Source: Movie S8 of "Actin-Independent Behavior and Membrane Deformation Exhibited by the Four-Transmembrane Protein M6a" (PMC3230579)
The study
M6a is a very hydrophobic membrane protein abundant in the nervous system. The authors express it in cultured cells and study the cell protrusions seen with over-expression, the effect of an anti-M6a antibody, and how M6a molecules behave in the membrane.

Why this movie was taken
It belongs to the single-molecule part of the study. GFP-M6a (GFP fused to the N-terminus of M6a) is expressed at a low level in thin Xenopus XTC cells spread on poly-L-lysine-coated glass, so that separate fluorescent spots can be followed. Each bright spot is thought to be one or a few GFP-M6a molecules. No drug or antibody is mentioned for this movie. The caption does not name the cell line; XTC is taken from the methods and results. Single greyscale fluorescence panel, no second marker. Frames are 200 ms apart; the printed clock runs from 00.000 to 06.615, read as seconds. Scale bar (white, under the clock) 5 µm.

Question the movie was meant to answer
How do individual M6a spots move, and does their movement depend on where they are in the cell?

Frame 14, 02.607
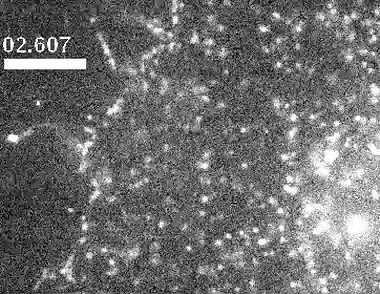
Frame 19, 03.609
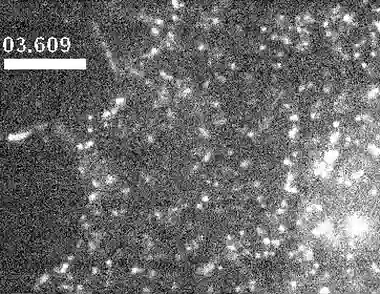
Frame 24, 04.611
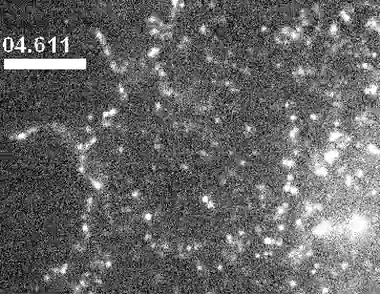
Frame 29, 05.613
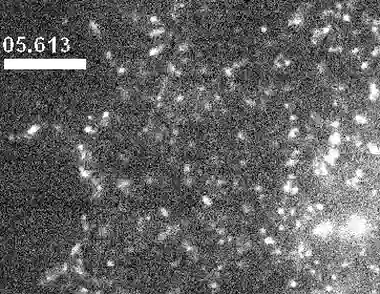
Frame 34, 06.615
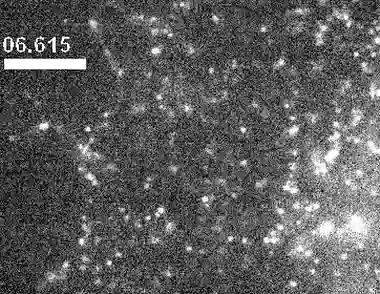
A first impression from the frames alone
A tip-rich M6a patch leaves the tip and slides as a unit toward the cell. M6a sits compactly at the tip for several seconds, then spreads (about frames 24-27). It regathers short of the tip and moves about 0.6-0.7 µm further toward the cell by frame 34, leaving the tip dim. Freely diffusing molecules should spread rather than stay together while drifting. The speed, about 0.6 µm/s, is well above the actin retrograde flow cited in the notes (1-5 µm/min). A drifting cluster, a travelling membrane bulge, a carrier vesicle inside the tube or a changing tilt of the tube are guesses. It is a single event.

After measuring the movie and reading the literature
Bright M6a patch glides back from protrusion tip
In one thin cell protrusion, seen once, a compact bright patch of the membrane protein M6a leaves the tip and glides about 1 µm toward the cell in just over a second, which resembles the back-and-forth gliding the authors describe, although separate molecules wandering independently would rarely stay together so well.

Untested first: there is no membrane marker and no repeat. This is one event, in 1 of 3 protrusions of the movie; S10 filopodia (0 of 3) are too crowded and S9 too slow to test it. What follows about cause is inference.

The event itself is seen. For about three seconds most light in the left protrusion sits near its tip. It loosens at frames 23-27, and from frame 28 to 34 a compact patch moves 0.93 µm toward the cell in 1.2 s. The image does not drift. Light lost from the tip, more than five-fold, appears in segments nearer the cell. The residual tip stays sharp while the out-of-focus base measures wider. Tilt, defocus and bleaching alone are poor explanations.

Two parts of the first account need narrowing. The tip empties, refills and empties again. And two lights are present at frames 25-27 and regroup at 28, so "as a unit" fits only the last 1.2 s, and loosely, because frame 32 is stretched.

Is it directed? A random walk with the observed steps travels this far with probability 0.05, before counting selection. Moves near 1.1 µm of both signs occur on another protrusion and the perimeter, and light in this tube earlier moved tipward. A motor is not needed, but not excluded.

Is it cohesive? The patch has roughly four to five times a median spot's light, weakened by clipping. In simulations with noise, bleaching and clipping, four or five independent molecules give such a run in 0-0.3% of movies, one diffuser in 12-13% at D 0.1-0.2 µm²/s, and a cluster with two loose molecules in 5%. This favours an oligomer or small cluster. Against it, the thresholds come from the event, two particles reach 3.6%, no model exceeds 2.6% in the final windows where the event lies, and D must exceed the paper's mean two- to five-fold. A tip trap does not rescue independent molecules.

The source paper tracks "single or oligomeric" M6a and says back-and-forth gliding in filopodia was obvious; Fig. 6C shows one speckle doing this. It does not describe a multi-spot patch. Fig. 2 shows tubules with hardly any vesicles but with swollen branch points, in another cell type. Myosin 10 work warns that short Brownian tracks look directed; IRSp53 forms domains on tubes without reported sliding.

I rate this a brighter single example of described gliding. What is left as new is the compactness of a multi-spot patch, once. Unclipped data, a membrane marker and kymographs of many protrusions would decide.

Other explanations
1. Two or more independent molecules grouped by chance: about 13%. For: two lights in frames 25-27, stretched in 32, a lagging part in 29-32; two particles pass in up to 3.6% of simulations. Against: 4-5 molecules pass in 0-0.3%, and the light equals 4-5 median spots, so two would have to be unusually bright.
2. Directed transport of a cluster, or a carrier vesicle inside the tube: about 14%. For: nearly monotonic run; low single-diffuser probability in the final windows (2.6%). Against: straightness p = 0.05 before selection, tip refilling, equal moves of both signs elsewhere. Fig. 2 shows tubules with hardly any vesicles, but in CHO cells. The actin flow quoted in the finding, 1-5 µm/min, is about 10 times slower. Direct tests (vesicle or actin marker at this rate) cannot be run.
3. Travelling membrane bulge or lipid flow carrying the molecules: about 8%. Untestable here without a membrane marker. Fig. 2 does show swollen branch points on M6a tubules, but at higher expression.
4. Tube tilting or focus change: about 3%. Against: sharp residual tip, light reappears further in.
5. Bleaching or display clipping alone: about 2%. Against: proximal gain.

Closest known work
Nearest: PMC3230579 (source, opened): same protein and movie, back-and-forth gliding of single or oligomeric M6a in filopodia. Left as new: only that a patch of 4-5 spots' brightness stays compact while it moves about 0.9 µm, in one event.
PMC5077179 (opened in part): single GFP-myosin 10 molecules diffuse at the membrane and move directionally in filopodia; warns that short Brownian walks can look highly directed by chance. Differs in molecule (a motor) and in direction.
PMC4634128 (opened in part): IRSp53 I-BAR forms dense and sparse domains along membrane tubes; differs in protein, and no further evolution of the domains was detected on later imaging.
PMC11900186 (not opened, search entry only): tension-driven bulging of retraction fibres, relevant to the bulge rival.
Sheetz et al., one-dimensional diffusion of antibody beads on M6a at growth cone edges, is known here only through the source paper's discussion.

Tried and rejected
Stage drift and repeated frames (none). Defocus or tilt (rejected). Tip bleaching alone (rejected). First top-left kymograph used wrong coordinates; replaced in a check. Automatic search for compact runs in six protrusions: it found none, including the known event, so its positive control failed and its zeros are not used as evidence of absence. Under its common processing the event tube has the highest compactness (0.55, against 0.39 and 0.36 for the other two and at most 0.23 in S10). Mode-decay D is noisy. 2D fits failed in frame 33 and on stationary reference spots. The tracker caps step size, which lowers D, and found only 3 long tracks here. S9 is too slow to show such a movement.

